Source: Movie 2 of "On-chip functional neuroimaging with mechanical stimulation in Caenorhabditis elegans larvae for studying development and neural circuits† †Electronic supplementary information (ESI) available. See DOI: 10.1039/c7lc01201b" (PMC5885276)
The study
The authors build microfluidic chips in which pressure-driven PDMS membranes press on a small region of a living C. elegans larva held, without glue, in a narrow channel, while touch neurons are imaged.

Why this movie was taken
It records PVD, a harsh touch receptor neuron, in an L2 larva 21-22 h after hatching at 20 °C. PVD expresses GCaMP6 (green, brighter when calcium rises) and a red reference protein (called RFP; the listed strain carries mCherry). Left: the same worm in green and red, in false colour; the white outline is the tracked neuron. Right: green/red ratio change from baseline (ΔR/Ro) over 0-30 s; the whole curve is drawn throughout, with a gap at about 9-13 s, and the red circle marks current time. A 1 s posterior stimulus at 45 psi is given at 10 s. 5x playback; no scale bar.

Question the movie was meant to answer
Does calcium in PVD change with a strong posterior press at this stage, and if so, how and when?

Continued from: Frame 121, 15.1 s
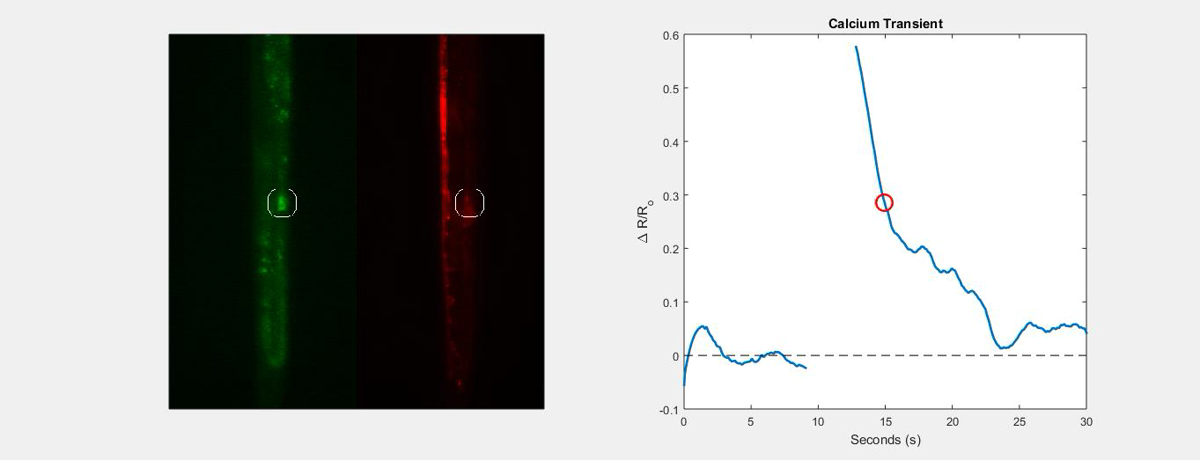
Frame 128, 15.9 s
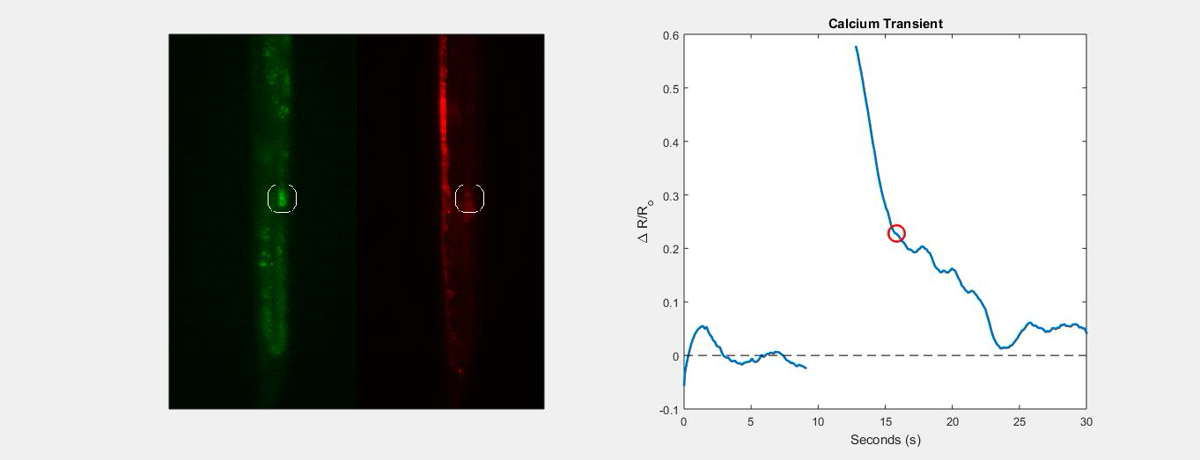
PVD is still clearing calcium, but recovery is slowing sharply: ΔR/Ro falls only from about 0.285 to 0.23 in 0.8 s, and its rate drops from nearly 0.1 per second to less than half that by the end. Because the ratio itself shrank by only a fifth, a single first-order process returning to baseline would not slow this much. Fast extrusion may be giving way to slower release from calcium buffers, mitochondria or ER, or a little calcium may still be entering. GCaMP6's nonlinearity and smoothing could also shape this bend. The cell body's GCaMP6 stays compact, with no dimming beyond flicker.

The tail tip now creeps headward about three times as far as PVD, shortening the stretch between them by roughly 5%. More than 4 s after release, this looks more like muscle contraction than the late relaxation suggested earlier, though tilt could contribute. Posture sensing could add slight calcium entry, but the timing overlap alone cannot show that.

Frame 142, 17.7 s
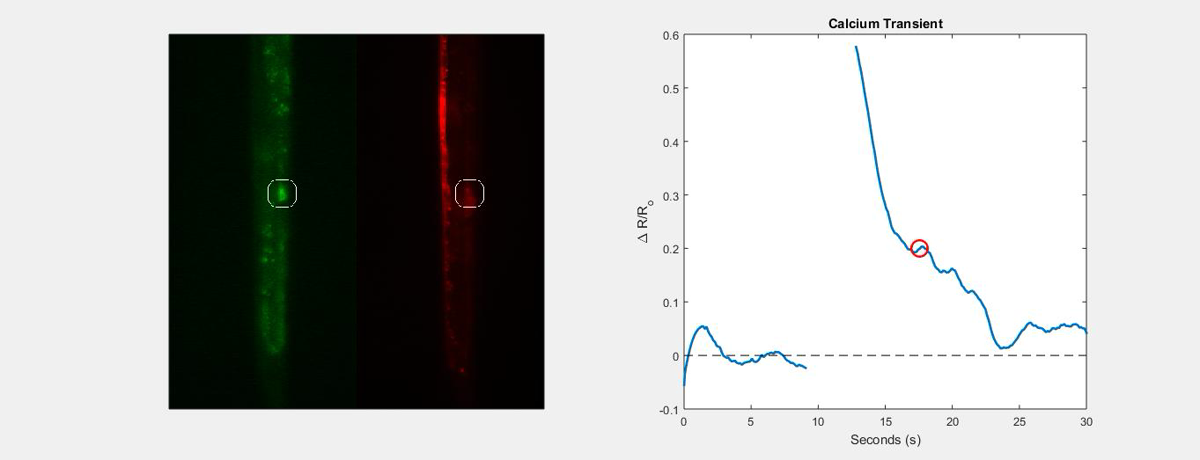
PVD's plotted calcium recovery has nearly stalled above rest: ΔR/Ro drifts from about 0.23 to just under 0.20 by 17.2 s, then levels off near 0.20. The final upturn is under 0.01, well within the resting wander, so it does not show a new calcium event. The level itself is still several times that wander, and GCaMP6 stays bright and compact in the cell body. RFP within the outline is not constant, however. It rises by about a tenth while GCaMP6 gains slightly less, as the rounder RFP-positive patch slips farther into the outline beside the GCaMP6 spot. PVD is therefore either coming better into focus or turning relative to the lens. Entry or release from stores may be almost balancing extrusion, but the levelling could also be shaped by this change of view.

PVD creeps headward slightly more than the tail tip, so the stretch between them lengthens again by 2-3%. That partial reversal fits relaxing muscle or a slow crawl better than one-way recoil. Because the plateau persists as the body lengthens, body shortening alone is a less likely cause of the lingering signal.

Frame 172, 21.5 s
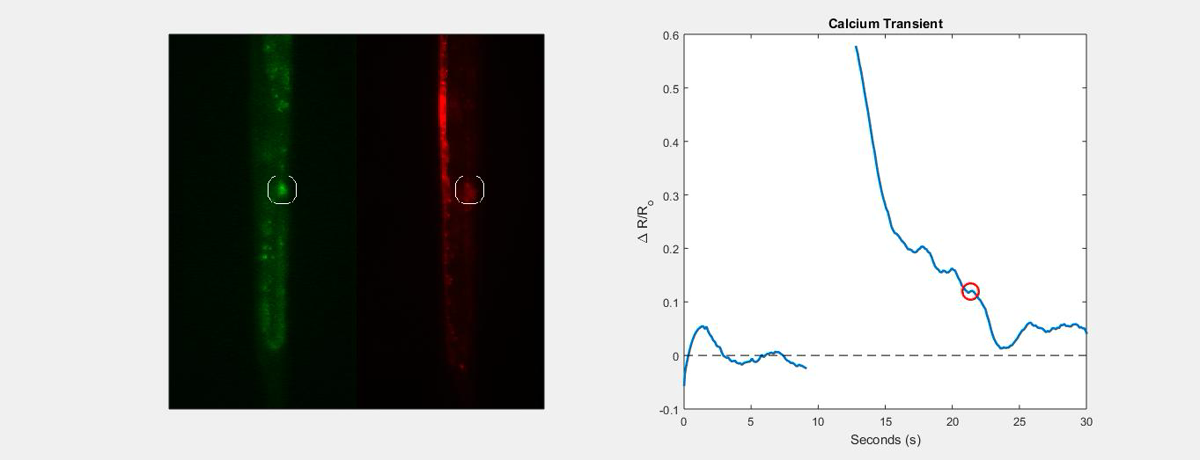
PVD's ratio falls again after levelling near 0.20 for only about a second, so the previous near-balance was at most a brief pause. ΔR/Ro drops to about 0.155 by 19 s, holds near 0.16 until about 20 s, then falls to roughly 0.12 by 21 s and pauses again. Overall it falls about 0.02 per second, several times slower than the early recovery even after allowing for the lower level. GCaMP6 dims only modestly, though, and stays well above its resting brightness. RFP within the outline climbs by about a tenth over the same time, reaching well above its pre-press level, because the rounder RFP-positive patch now sits almost over the GCaMP6 spot.

Much of this slow decline therefore comes from the reference growing rather than GCaMP6 fading. If better focus raised both signals, falling calcium could be hidden in the nearly steady GCaMP6, and slow extrusion against buffers or stores remains possible. If the patch is another cell or structure entering the outline, the decline is partly false and PVD's calcium may have stayed raised. The steps are too small to interpret. The cell body and tail tip creep headward together, with no jump matching the steps.

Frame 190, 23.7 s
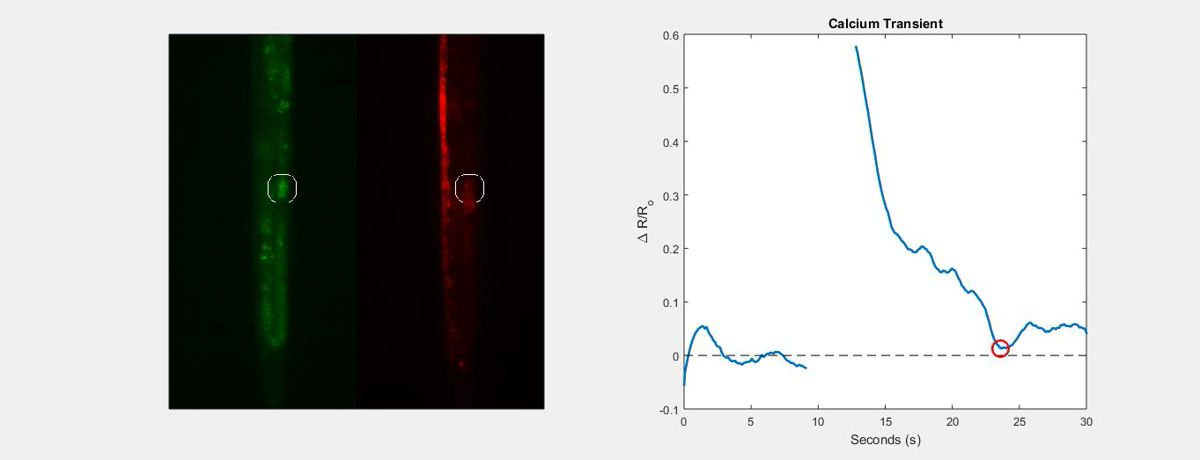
PVD has brought its calcium ratio back to the resting range for the first time since the press, about 12 s after the body was released. ΔR/Ro eases from 0.12 to about 0.09 by 22.5 s, then drops at nearly 0.1 per second to about 0.02 by 23.3 s before flattening near 0.015. The drop begins with GCaMP6 dimming while RFP stays steady until about 23.1 s, as expected for a real calcium fall. A lingering supply may have stopped, such as residual voltage-gated entry or release from stores.

From 23.1 to 23.7 s, however, the view of the neuron changes. RFP within the outline falls by more than a third as the rounder patch slips back out on the tailward side. GCaMP6 keeps dimming and stretches from a compact spot into a longer, softer streak like the one seen before the press. PVD and the tail tip shift slightly tailward, then headward together over this interval. The larva has probably rolled or tilted back toward its pre-press posture, so the final part of the recovery mixes calcium with optics and cannot be timed precisely.

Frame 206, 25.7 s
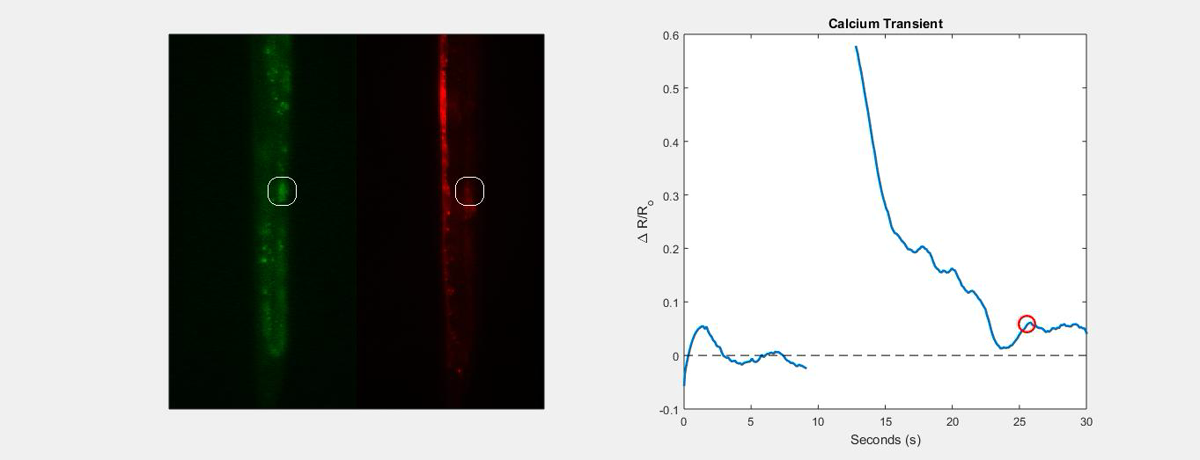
PVD's calcium ratio partly rebounds after its dip: ΔR/Ro stays near 0.015 until about 24.4 s, then climbs to about 0.06 by 25.7 s. That is only about a tenth of the first plotted post-press value and about as high as the early pre-press swing, so it is not clear evidence of a second touch response. GCaMP6 first goes on dimming until about 24.5 s, along with RFP, and then recovers by only a few percent while RFP stays flat. The neuron keeps the elongated appearance it regained at the end of the dip. The rebound weakens the previous suggestion that a lingering calcium supply had shut off, because the dip may have been partly a motion or focus error.

The larva shifts tailward in two small steps, around 24.5-24.9 s and 25.2-25.7 s. In the first, PVD and the tail tip move together. In the second the tail tip moves about three times as far, so the body between them lengthens by about 3%, probably as muscle relaxes or the worm crawls slightly. Posture sensing could add a little calcium entry, but the ratio keeps rising between the steps, so the link is uncertain.

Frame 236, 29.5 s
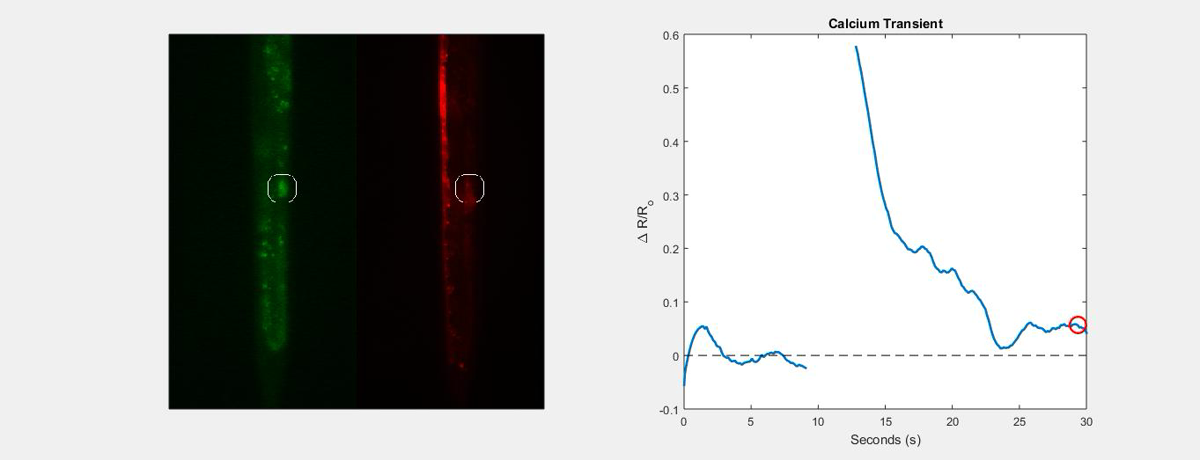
PVD has settled into a steady calcium level close to rest: ΔR/Ro stays between about 0.045 and 0.06, with no new transient, and the curve ends near 0.04. That matches the top of the pre-press wander but is sustained rather than brief. GCaMP6 and RFP both brighten by roughly a tenth together, so the flat ratio probably hides a small return toward focus. RFP ends no dimmer than before the press, so bleaching of the reference is an unlikely cause of the offset. Slight residual calcium, a new balance between leak and pumping, or a slightly different view of the cell could each explain it.

PVD and the tail tip drift slightly headward together, mostly by 28.2 s, yet the ratio barely changes. This weakens the previous note's suggestion that small posture changes raise PVD calcium.

Overall, this L2 neuron responds to one hard posterior press with a large rise, at least 0.58 by 12.8 s, and the ratio returns over roughly 10 s. The machinery for harsh-touch calcium signalling therefore probably works before the dendritic arbor is complete. In older worms, cutting PVD's primary dendrites leaves harsh-touch behaviour intact [PMC7615967], so a full arbor may not be needed. The recovery's shape is less secure, because the view changed during it, and one trial cannot identify the channels.

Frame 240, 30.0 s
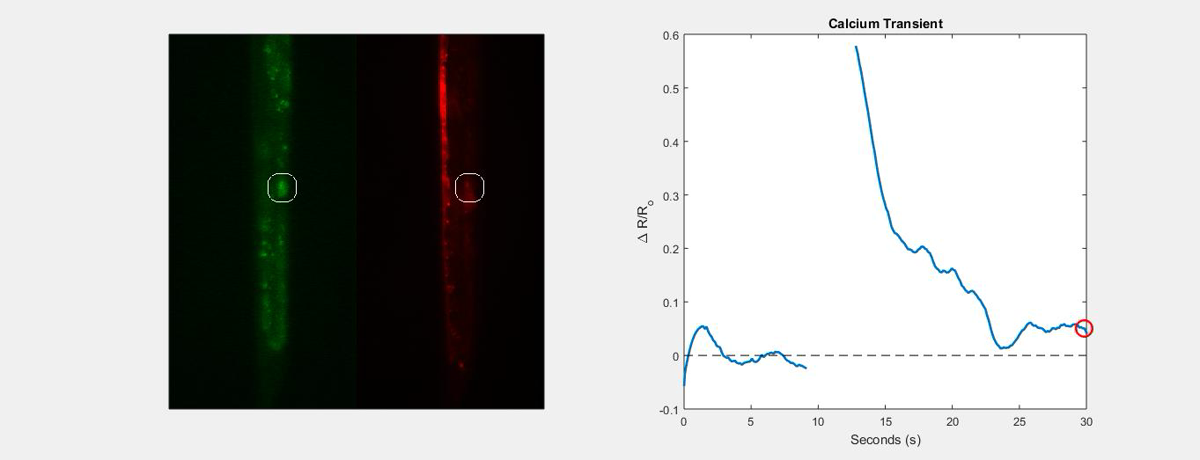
PVD ends the recording at its settled calcium level, with no visible change beyond flicker over the last half second. ΔR/Ro eases from about 0.055 to 0.05 or slightly lower, GCaMP6 stays visible in the cell body, RFP stays near its pre-press level, and the cell body and tail tip hold their positions. Leak and extrusion are therefore probably close to balanced.

The small offset above zero has now lasted more than 4 s without a clear decline, and it followed a dip to about 0.015. Calcium left over from the press should keep falling, so that explanation looks less likely than a slightly shifted resting balance or a slightly different focus or orientation of the cell. Return to near-resting calcium does not show that PVD has regained full touch sensitivity: its channels or downstream synapses could still be adapted, and only a second press would test that.

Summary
PVD is a harsh-touch neuron. In older animals, strong pressure is thought to open its mechanosensitive channels, and the resulting depolarization admits calcium. In this L2 larva, PVD stayed near rest before the press, with ΔR/Ro between about -0.06 and +0.05. The stimulus label was on by 10.2 s, but the load visibly reached PVD's region only at 10.4-10.5 s, when the tissue blurred and slid tailward. From 10.7 to 11.4 s GCaMP6 in PVD brightened while RFP and the equally blurred tissue did not, the first image-based sign of rising calcium. The body rebounded at 11.4-11.5 s, after the label went off. GCaMP6 was highest from about 12.2 to 12.7 s, roughly twice its resting brightness above background. When the ratio plot resumed near 12.8 s it read about 0.58 and was already falling. It dropped to about 0.23 by 15.9 s, then more slowly and in steps to about 0.015 near 23.7 s, partly rebounded to about 0.06 and ended near 0.05. During the slow phase RFP within the outline rose while GCaMP6 dimmed only modestly, and both fell together at 23.1-23.7 s as the view of the cell changed.

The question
Yes: calcium in PVD very probably rises after a strong posterior press at this stage. The movie answers this partly. It is clear on the size relative to rest, about ten times the pre-press wander. The images suggest that the rise begins while the body is still pressed, some tenths of a second after force arrives, and peaks about a second after release. The plot gap hides the ratio at those times, and blur from 10.5 to 11.4 s makes the onset provisional. The ratio returns to near rest in roughly 10 s, but its time course is less secure, because an RFP-positive patch moved into the outline after the press and left it near 23.5 s. One trial without an unpressed or weaker-press control cannot fully exclude a focus or motion contribution, identify the channels, or show how reliably PVD responds. Earlier chip work in PVD found calcium responses graded with pressure and duration [PMC5575793].

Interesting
First, GCaMP6 seems to rise before the press lets go, so sustained load or its onset, not only release, probably drives PVD. Confidence is moderate, because PVD may have shifted in depth while the tissue stayed blurred. Use presses of different length with fast volumetric imaging, and see whether the rise follows onset or release.

Second, the slow, stepped recovery from about 16 to 23.7 s may be partly optical. I am fairly confident that RFP within the outline rose and then dropped, but not whether the patch is part of PVD. If it is not, calcium may have stayed raised until about 22.5 s and then fallen quickly. Label PVD alone, image in depth, and compare many trials, then test mutants of the ER or voltage-gated calcium channels.

Third, the ratio rose and fell in the first 3 s without a press, with GCaMP6 brightening while RFP did not. It could reflect a response to the imaging light or to the larva's own shortening. Confidence is low. Vary light onset and intensity, and test *lite-1* mutants, the background used in other touch-neuron imaging to remove blue-light responses [PMC7010410]. The larva also drifted headward after the press, but it was already drifting that way before it, so the movie gives no good evidence of escape.

